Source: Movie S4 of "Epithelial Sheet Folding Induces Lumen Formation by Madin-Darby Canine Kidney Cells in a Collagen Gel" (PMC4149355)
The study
The authors grow sheets of Madin-Darby canine kidney (MDCK) epithelial cells on a soft collagen type I gel, cover them with a second layer of collagen gel, and film what the cells do. They also test the roles of integrin-β1, Rac1, ROCK, apical-basolateral polarity and substrate rigidity.

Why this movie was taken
It belongs to a set in which sheets were cut into letter shapes with a micromanipulator before the overlay, to vary the starting shape. Here the sheet was cut into an "O", so it has an outer edge and an inner edge around a cell-free centre. No drug treatment is mentioned. Single panel, greyscale, apparently phase contrast (10× objective) with no fluorescent marker. Observation began immediately after the gel overlay. The methods give one image every 5 min; 1 s of video is 30 min of real time. No clock or scale bar is visible in the frames supplied.

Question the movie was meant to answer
How do the cells and the outer and inner edges of an O-shaped sheet behave over time under a collagen gel overlay, and what happens to the sheet's overall shape?

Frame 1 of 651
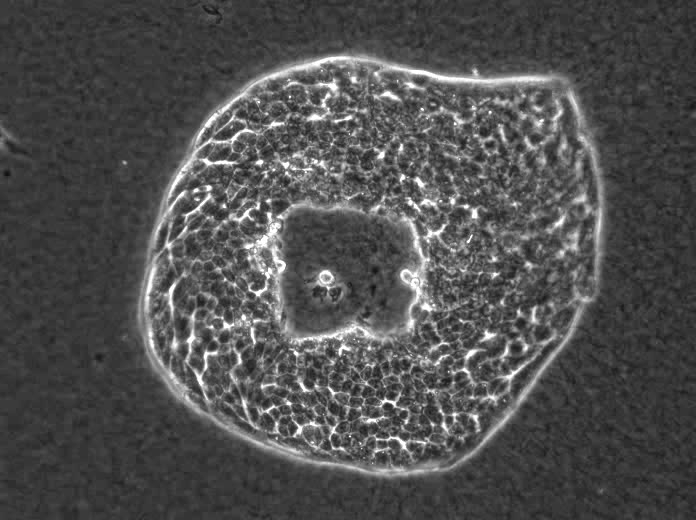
This is an MDCK epithelial sheet, a kidney-tubule-derived monolayer whose cells adhere through E-cadherin junctions and normally have a free apical surface on top and an integrin-anchored basal surface on the matrix below. The collagen overlay has just removed that asymmetry: apical surfaces now face collagen too, which integrin-β1 can bind. In earlier overlay work, MDCK cells responded by reorganising their polarity and rearranging into lumen-containing structures. Cutting an O asks how that response plays out at two edges, one bounding the sheet outside and one enclosing a gap. The inner edge could close as a wound does, by crawling or by actomyosin contraction, or the sheet could move differently once covered by gel.

At this starting point the sheet is still a continuous, cohesive ring. Closely packed polygonal cells tile most of it, with elongated cells along parts of the outer margin. Their outlines are less distinct in one sector, perhaps because the tissue there is thicker or out of focus. The outer edge is smooth with a strong phase rim, so it may be thick or slightly raised, and no broad lamellipodia are evident. The inner edge is angular and more ragged, with rounded cells, probably damaged by cutting, on or near it. The centre is otherwise nearly cell-free.

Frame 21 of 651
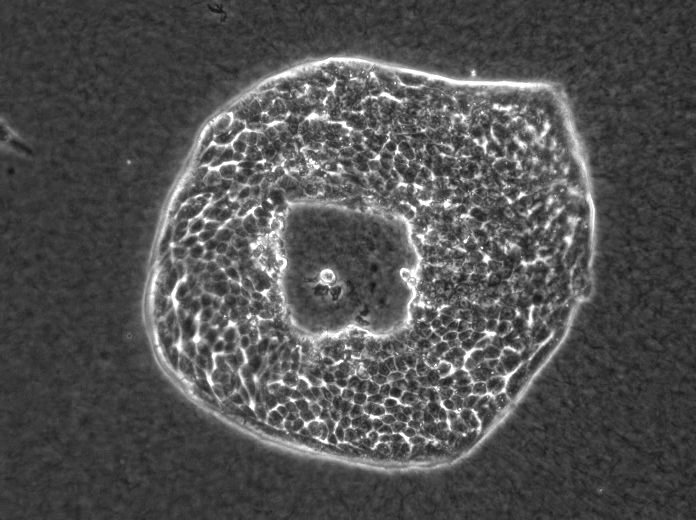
The sheet is settling under its new gel cover as a cohesive ring, with only small inward adjustments at its outer edge over roughly 40 minutes, taking one video second as 30 minutes. The ring's outer footprint falls by about 3%, mostly where the margin around the projecting corner and its adjoining side draws in. No lamellipodia are visible, which suggests mild contraction or gel settling rather than outward crawling.

The inner edge has barely advanced. One corner is more rounded, but the gap stays open at nearly its original size, so rapid wound-like closure has not begun. The isolated round cell in the gap has neither spread nor migrated.

Within the ring, cells along part of the outer margin that looked stretched are now more compact and polygonal, and cell borders have sharpened, including in part of the previously indistinct sector. Junctional tension or changing cell height could explain this, probably as cells adjust to collagen on their apical side, but a focus shift as the gel settles could contribute. Neither polarity nor integrin engagement is visible here.

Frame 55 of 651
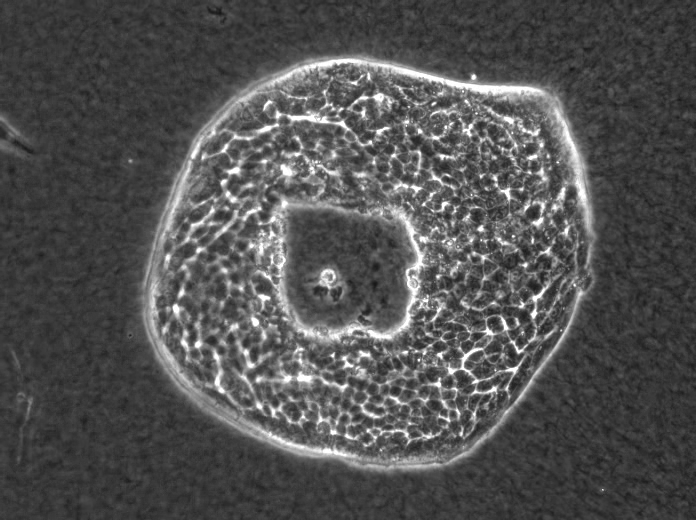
The outer edge begins to cover its own sheet while both outlines stay almost in place. Over roughly 70 minutes, the outer margin draws in slightly at the projecting corner, which becomes blunter, and the nearby edge dips inward. No lamellipodia reach into the surrounding gel, so contraction or inward remodelling fits better than spreading.

Just inside parts of the outer edge, a hazier band now obscures the cell outlines: around the corner, along the adjoining upper margin, and along the lower margin, where its inner limit is already creeping steadily away from the rim. Inside the upper-left margin, bright cell borders have gradually aligned into a long arc, roughly parallel to the edge. The margin cells may be thickening or starting to overlie their neighbours, perhaps by gripping the collagen above them through integrin-β1, but phase contrast cannot separate layers from a focus shift.

The inner edge behaves differently: its notches smooth slightly and a rounded cell on it becomes less prominent, yet the gap barely narrows. Smoothing without closure suggests local tension or cell rearrangement, with no sustained advance so far.

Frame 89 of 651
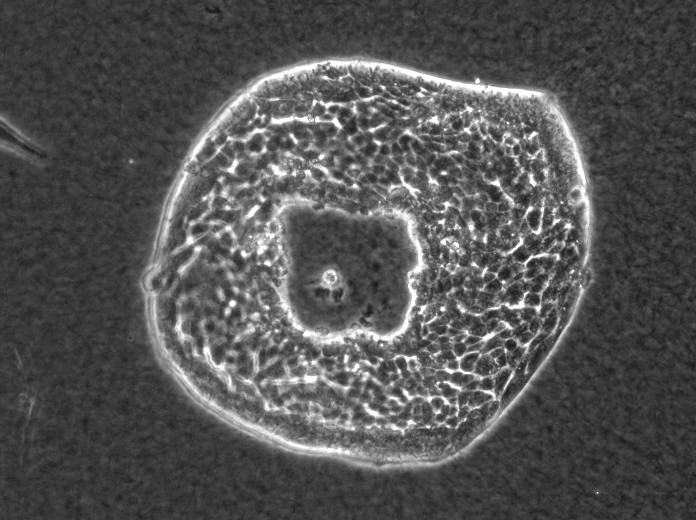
The outer margin now appears to be turning or climbing over the sheet's own apical side, making a second layer. The hazy, granular band widens over about 70 minutes and now runs along much of the perimeter. It is clearest on the lower margin, where a bright line parallel to the edge marks its inner limit and sharply outlined cells resume beyond it. That local boundary, forming while the outline stays nearly fixed, weakens the focus-shift explanation. Similar edge-parallel alignment appears at the lower left.

A free edge that grips the overlying collagen, probably through integrin-β1, could pull itself inward this way and bring apical surfaces face to face. In a three-dimensional fluorescence film from the same study, an overlaid MDCK sheet edge does lift and fold back over its own sheet within hours. Here marginal thickening without a fold remains possible.

The gap stays about the same size and its lone cell remains rounded, so wound-like closure still has not begun. Cells along its lower edge look more granular and less distinct, perhaps an early, weaker version of the same response. A rounded bulge appears at the left outer margin, and its fate is unclear.

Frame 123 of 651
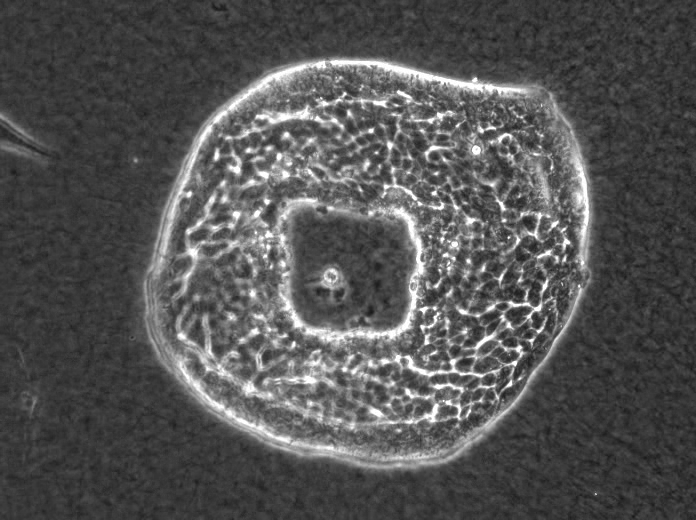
The fold-like response is extending around the outer margin and probably beginning at the inner one, with each edge working back over its own sheet. Over about 70 minutes the granular band becomes more continuous along the upper and lower-left margins, and a bright ridge marks its inner limit beside the upper-right corner. The outline barely shrinks, so the advance is mostly over the tissue. That fits a free edge pulling on the overlying collagen, probably through integrin-β1, although phase contrast cannot prove two layers.

Around the gap, similar hazy strips now border the upper and lower sides, strengthening the earlier hint of a weaker inner response. The notches straighten into a smooth, rounded quadrilateral without the gap closing, which suggests tension along a cohesive edge, perhaps actomyosin-based.

The left outer bulge flattens into the margin, so it was temporary. A bright, rounded cell appears within the upper-right sheet and persists, possibly extruded or dying.

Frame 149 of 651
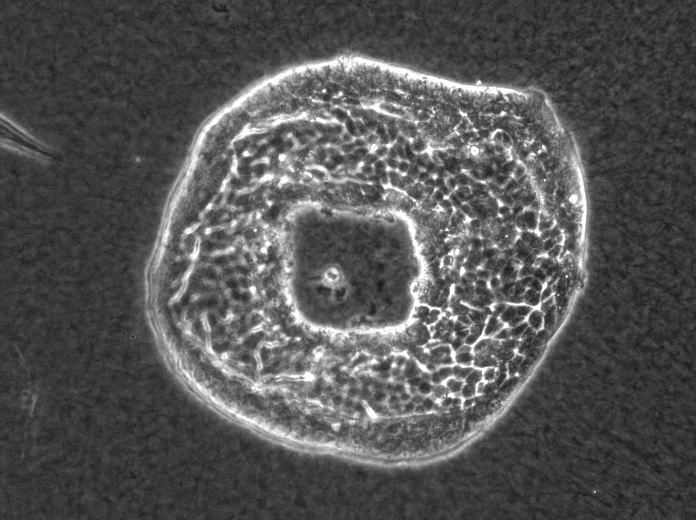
The outer margin keeps advancing over the sheet, farthest along the lower margin, where the band's inner limit continues its steady inward march. Over about 50 minutes, its boundary also becomes sharper on the upper-left and left flank: scattered bright borders join into a nearly continuous line that separates the granular band from the sharply outlined cells inside, although this line itself moves little. The uncovered interior shrinks while the footprint stays nearly fixed. This supports folding over uniform contraction, although cell layers still cannot be resolved.

The outline is becoming more angular: a small peak forms at the upper margin and the upper-left side flattens between corners. Tension along the rim may be pulling straight segments between points held more firmly by collagen.

The inner edge shows no wound-like closure. Its right side bows slightly back into the tissue, nearby cells look hazier, and fine radial striations fringe its left and lower sides. These may be cells gripping collagen and drawing back from the gap, a weaker version of the outer response. The gap's lone cell stays round.

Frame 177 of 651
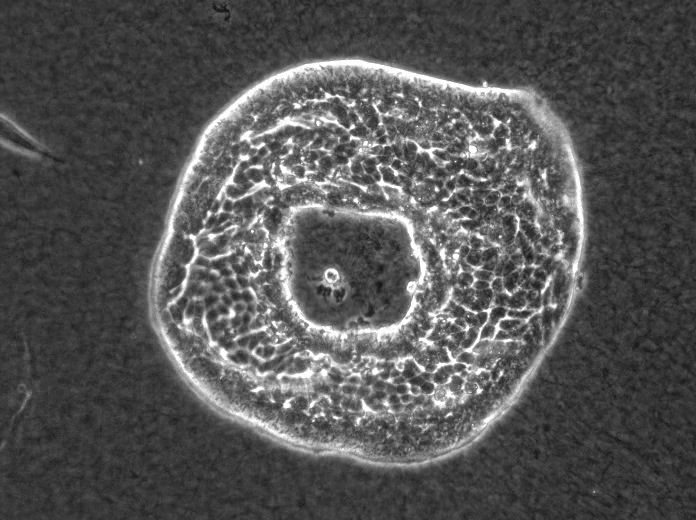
The inner edge is now joining the response more fully. Over about 55 minutes, a granular collar develops beside the right side of the gap, and bright cell borders there line up in an arc parallel to the rim, linking with the strips above and below. The gap hardly narrows, so these cells probably draw back over or thicken into their own sheet instead of closing the hole, perhaps by pulling on collagen.

The outer fold advances unevenly. Its limit keeps moving inward along the lower margin, especially toward the lower left, even though the bright line there breaks into separate cell borders. The ridge near the upper-right corner fades almost in place and the upper-left line barely moves, so those segments may be held back or rearranging. A focus change sharpened much of the sheet early in the interval, which affects how the lines look but not where they are.

The outer margin pulls in slightly and rounds off; the upper peak disappears, so the angularity I noted was at least partly temporary. A cohesive rim under tension would smooth such points. The corner becomes a diffuse, blunt flap, possibly tissue curling out of focus.

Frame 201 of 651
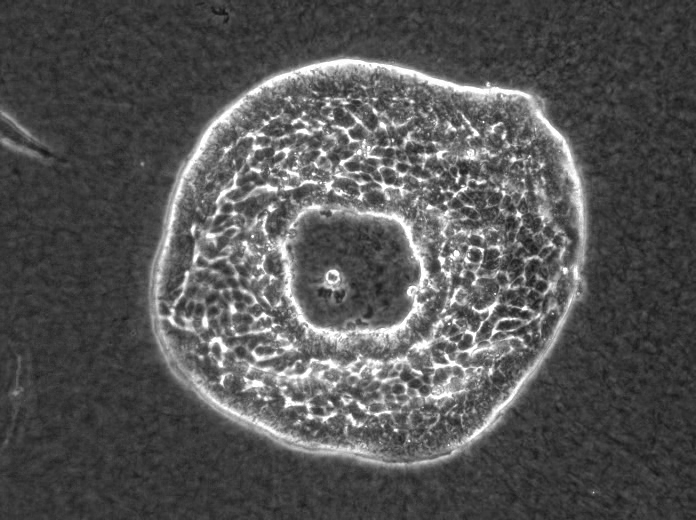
The inner edge is still strengthening its response while the gap stays open. Over about 50 minutes, the collar beneath the gap becomes a wider, more continuous band of fine radial striations, and the upper-left corner gradually fills and rounds. The gap's area barely changes, so marginal cells are probably thickening or drawing back over their own sheet under rim tension; a contractile purse string closing the hole would have shrunk it more.

Along the outer edge, the fold now advances most at lower right, where granular tissue takes over from cells that had been distinct and the limit moves closer to the collar. On the upper-left and left flank it gains little, and the bright lines that marked its limit there break into separate cell borders, as happened earlier on the lower margin. A front can evidently lose its continuous line without retreating, perhaps because the cells leading it exchange neighbours.

The projecting corner changes from a diffuse flap to a sharply rimmed point, so its earlier blunting was not lasting. Tissue there may have folded further or returned to focus, while the adjoining margin remains slightly concave.

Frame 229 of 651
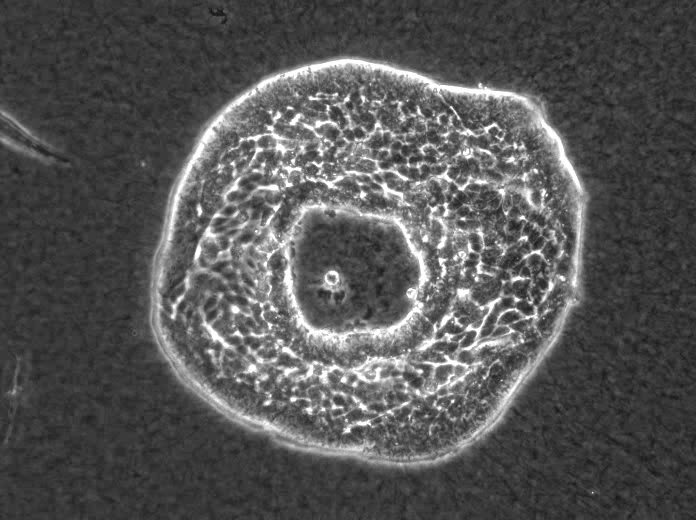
Both folds are now advancing over the sheet, narrowing the clearly outlined interior from each side while the footprint and gap hardly change. Over about 55 minutes, the granular collar around the gap widens. On the right, bright cell borders line up farther from the rim, and a smooth band develops around the upper-left corner. Because the hole does not shrink appreciably, this still favours marginal cells drawing back over or thickening into the sheet, probably by pulling on collagen, although phase contrast cannot show layers.

The outer band covers more ground than the inner one, though unevenly. At lower left it obscures cells that had been distinct near the rim, and its limit comes close to the collar's own limit below the gap. Along the lower right that limit becomes a long, oblique line of aligned borders. The two folds are therefore approaching each other and not merely widening along their own rims.

Small steps also appear in the upper and lower margins, perhaps where neighbouring rim segments pull to different extents. The projecting corner blunts again, so its sharp point was temporary.

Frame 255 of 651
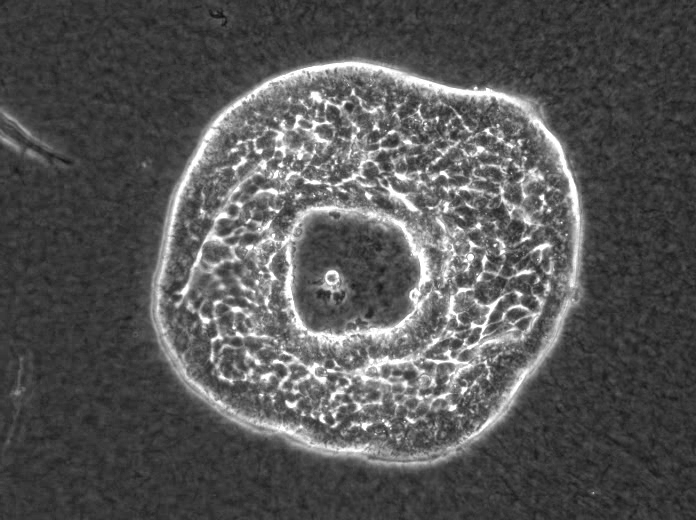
The two folds are closing on each other, most clearly below and to the lower right of the gap. Over about 50 minutes, the outer front sweeps inward at lower right, so the oblique line that marked it gives way to streaked borders nearer the collar; its loss reflects a moving front more than a chance alignment of cells. Below the gap, bright borders join into a longer line at the collar's inner limit, and the granular collar widens to the right of the gap. The gap becomes rounder at its upper-right corner but keeps nearly the same area, so cells still seem to be drawing back over, or thickening into, their own sheet.

On the left flank, borders rejoin into a long ridge lying slightly farther in than before, so the earlier break-up there was not a lasting stop.

The outer steps and projecting corner round off with only slight inward movement, as expected of a rim under tension. In the upper-right interior, compact polygonal cells become more irregular and granular, possibly because a second layer is covering them or neighbours are rearranging; phase contrast cannot distinguish these.

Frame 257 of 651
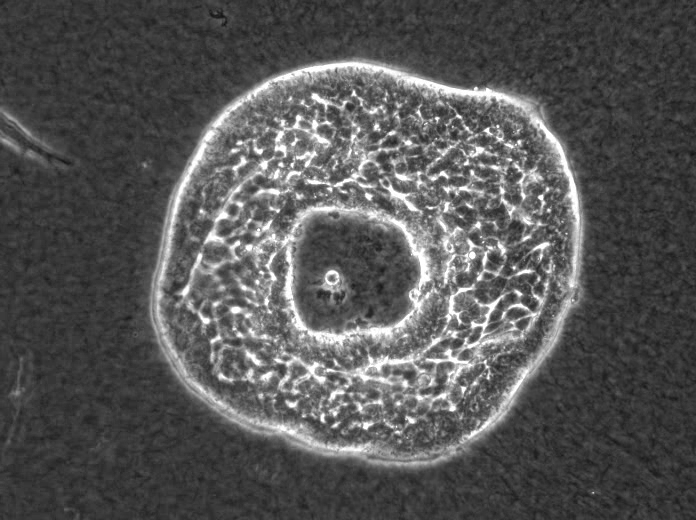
Neither fold advances measurably over these few minutes, about one camera interval. The outer margin, the gap and the inner limits of both granular bands stay almost exactly where they were, so the fronts move over hours and not in sudden jumps.

The cells between the folds are less still. In the interior above and to the right of the gap, bright borders shift and reconnect slightly, and a few small, rounded outlines become clearer beside the collar. The cells there are probably adjusting their junctions and shapes within a cohesive sheet. Some could be rounding up to divide or be extruded, but two time points this close cannot show that, and slight focus changes also alter border brightness.

This contrast suggests that rapid, local cell remodelling adds up only slowly to movement of the tissue edge. The gap's lone cell stays round, and closure still has not begun.

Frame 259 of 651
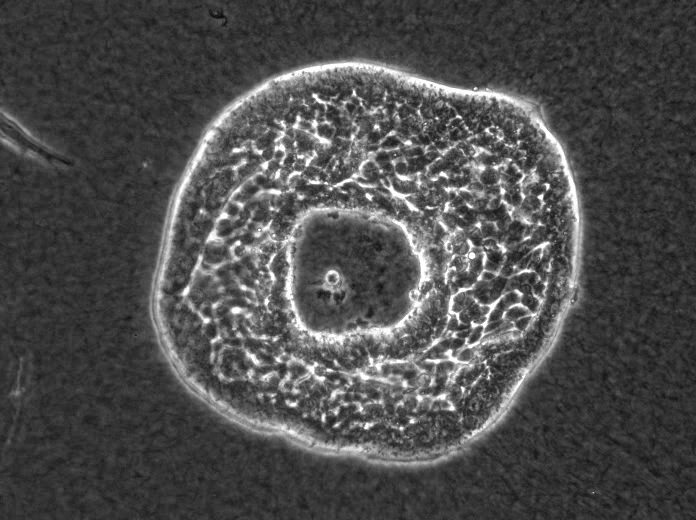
Neither fold moves measurably over these few minutes. The outer margin, the gap outline and the width of the granular collar are essentially unchanged, and the gap's lone cell and the rounded cell on the inner rim stay in place. The cohesive rims are therefore holding their shape on this timescale, with no sign of closure or sudden retraction.

Small border changes appear around the gap: above it, short bright borders look more continuous, while part of the long line below the collar looks fainter and more broken. These cannot be read as cell behaviour, because the bare gel darkens by nearly a tenth at the same moment and the whole sheet becomes sharper, so exposure and focus were evidently adjusted. The rounded outlines beside the collar persist without dividing or leaving the sheet, so my suggestion of division or extrusion gains no support here.

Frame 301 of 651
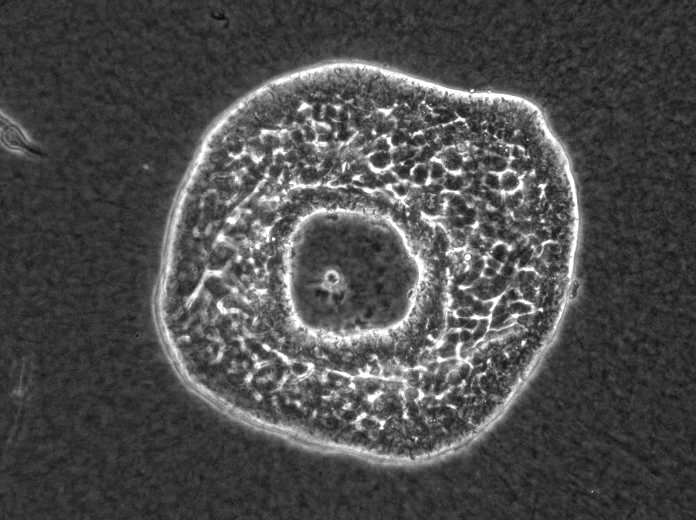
The outer fold reaches the collar at lower right, so the two folds begin to meet. Over about 85 minutes, the outer front there moves steadily inward until its oblique line runs into the line of borders below the gap. Short borders above the gap join early into a smooth arc parallel to the rim, and a similar line settles beside its right side, so the granular, radially striated collar is now almost completely outlined. The gap narrows only slightly, and marginal cells still appear to be drawing back over their own sheet, probably by pulling on collagen.

On the right flank, a wedge of sharply outlined cells remains between the collar, the oblique line and the outer band. It probably is still the uncovered original sheet. At left the ridge fragments and shortens, yet what is left of it lies farther inward, so that front is still advancing.

The step in the lower margin flattens, consistent with rim tension. In the upper-right interior, several cells regain distinct, rounded outlines, so it is uncertain that a second layer covers them. Outside the sheet, an isolated elongated cell retracts, briefly rounds and extends again.

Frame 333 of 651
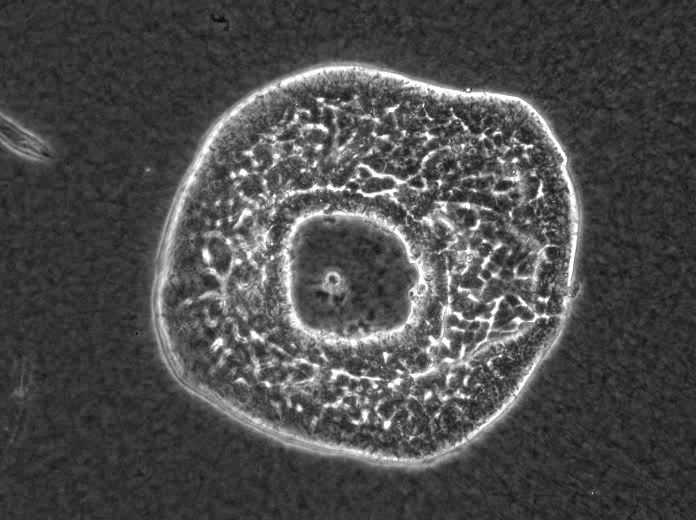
The two folds have met at lower right and now enclose the remaining distinct cells on the right flank. Over about 65 minutes, the oblique line and the line below the gap join at their inner ends into one continuous boundary, and the oblique line lengthens until it nearly reaches the outer margin. Late in the interval an edge-parallel arc appears on the right side, with granular tissue between it and the rim. Cells inside these limits stay sharply outlined and polygonal, as expected of sheet not yet covered, although layers are not resolved.

The meeting of the lines makes a moving fold front a better explanation than cells merely aligned by tension.

The left ridge dissolves into separate, partly rounded outlines as it nears the collar, so cells are rearranging there. In the upper-right interior, the rounded outlines I noted flatten into irregular borders early on, and some above the collar join into a branched line. Their distinctness was therefore temporary and says little about layering.

The gap keeps its area, and rounded cells on its right rim become more prominent without leaving it.

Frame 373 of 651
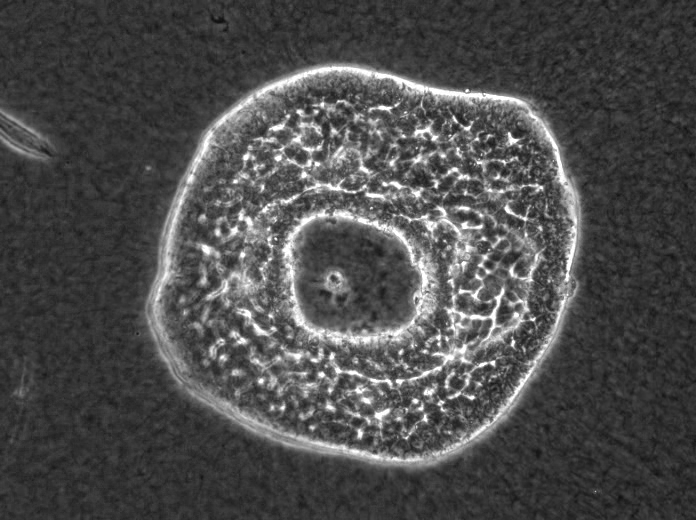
Both folds are advancing on the right side of the ring, squeezing the distinctly outlined cells there into a narrower patch. Over about 80 minutes, the strip between the two fronts beside the gap narrows by roughly a tenth: the collar's limit moves slightly farther from the rim, and late in the interval the outer band starts to widen. The gap keeps nearly the same area while its right rim smooths and the rounded cells there become less prominent. Rim cells still appear to be drawing back over their own sheet, probably by pulling on collagen.

At lower right, where the folds met, a single line of borders persists and joins early with those below the gap into a smooth arc. This is probably the seam between the two fronts. The outer part of the oblique line fades as granular tissue becomes continuous along the edge, so the patch is being closed from that corner as well. The outer band also widens at upper left.

The left margin develops a blunt outward bulge below a shallow indentation, while a small peak on the upper margin comes and goes. Uneven pulling or anchorage along the rim could cause both.

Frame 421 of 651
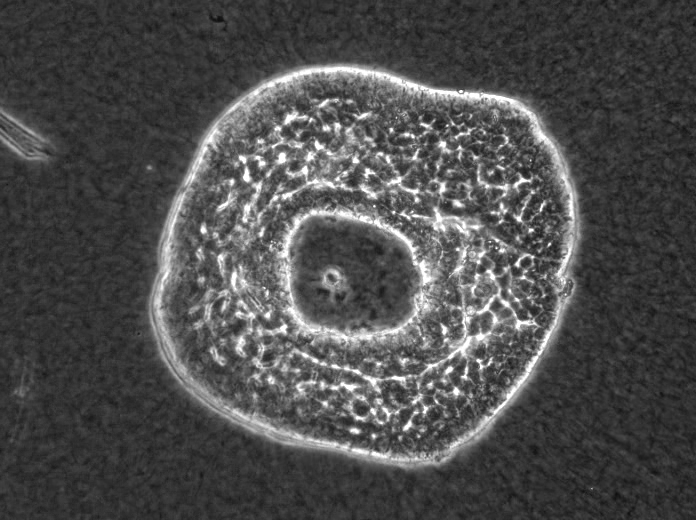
The outer fold sweeps inward on the right flank, so the patch between the two folds shrinks quickly while the gap stays open. Over about 95 minutes, the distance between the fronts beside the gap falls by about a third. Most of this is movement of the outer front; the collar's limit creeps only slightly farther from the rim. The gap keeps nearly the same area, so the tissue is covering itself from both sides rather than filling the hole.

The borders below the gap extend toward the left and link with a smoother line on the right. Below and at lower right they probably mark the seam where the folds have already met.

Behind the advancing front, cell outlines reappear almost to the right margin. They may belong to the new upper layer, or to changing cell height or focus, so distinct outlines alone do not identify uncovered sheet. At lower left the granular band widens and hides cells that had been distinct.

Late in the interval, a straight ridge forms from the collar's upper-right side toward the right flank. It crosses the ring instead of following either rim, so it may be the upper limit of the closing patch or a crease between tissue regions pulled differently.

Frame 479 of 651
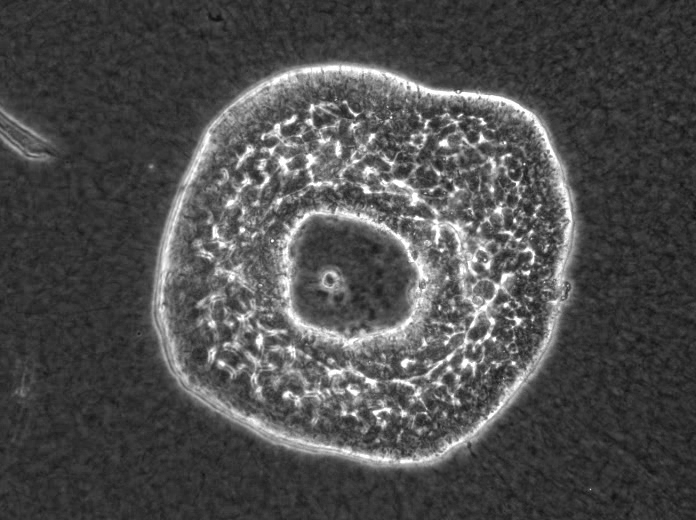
The last distinct patch on the right is closing between the two folds. Over about two hours, the outer front moves inward until only a small group of cells, including a large round one, remains between it and the collar; the strip is now about half its width at the start. At lower right, the smooth collar arc breaks up midway and an oblique row of bright borders replaces it farther from the rim, where the fronts come together. That row is probably the seam extending up the right side. The gap keeps nearly the same area.

The line above the gap thickens early and extends until it nearly meets the arc on the right. The straight ridge across the ring disappears within about 40 minutes, leaving a hook that bends into the collar's right arc and bounds the patch above, so the ridge was short-lived.

The outer rim smooths as the left bulge and indentation flatten and the lower-right corner rounds, consistent with cohesive rim tension. Along the upper right, a narrow granular fringe returns, although in that sector I cannot follow a clear front and layers remain unresolved.

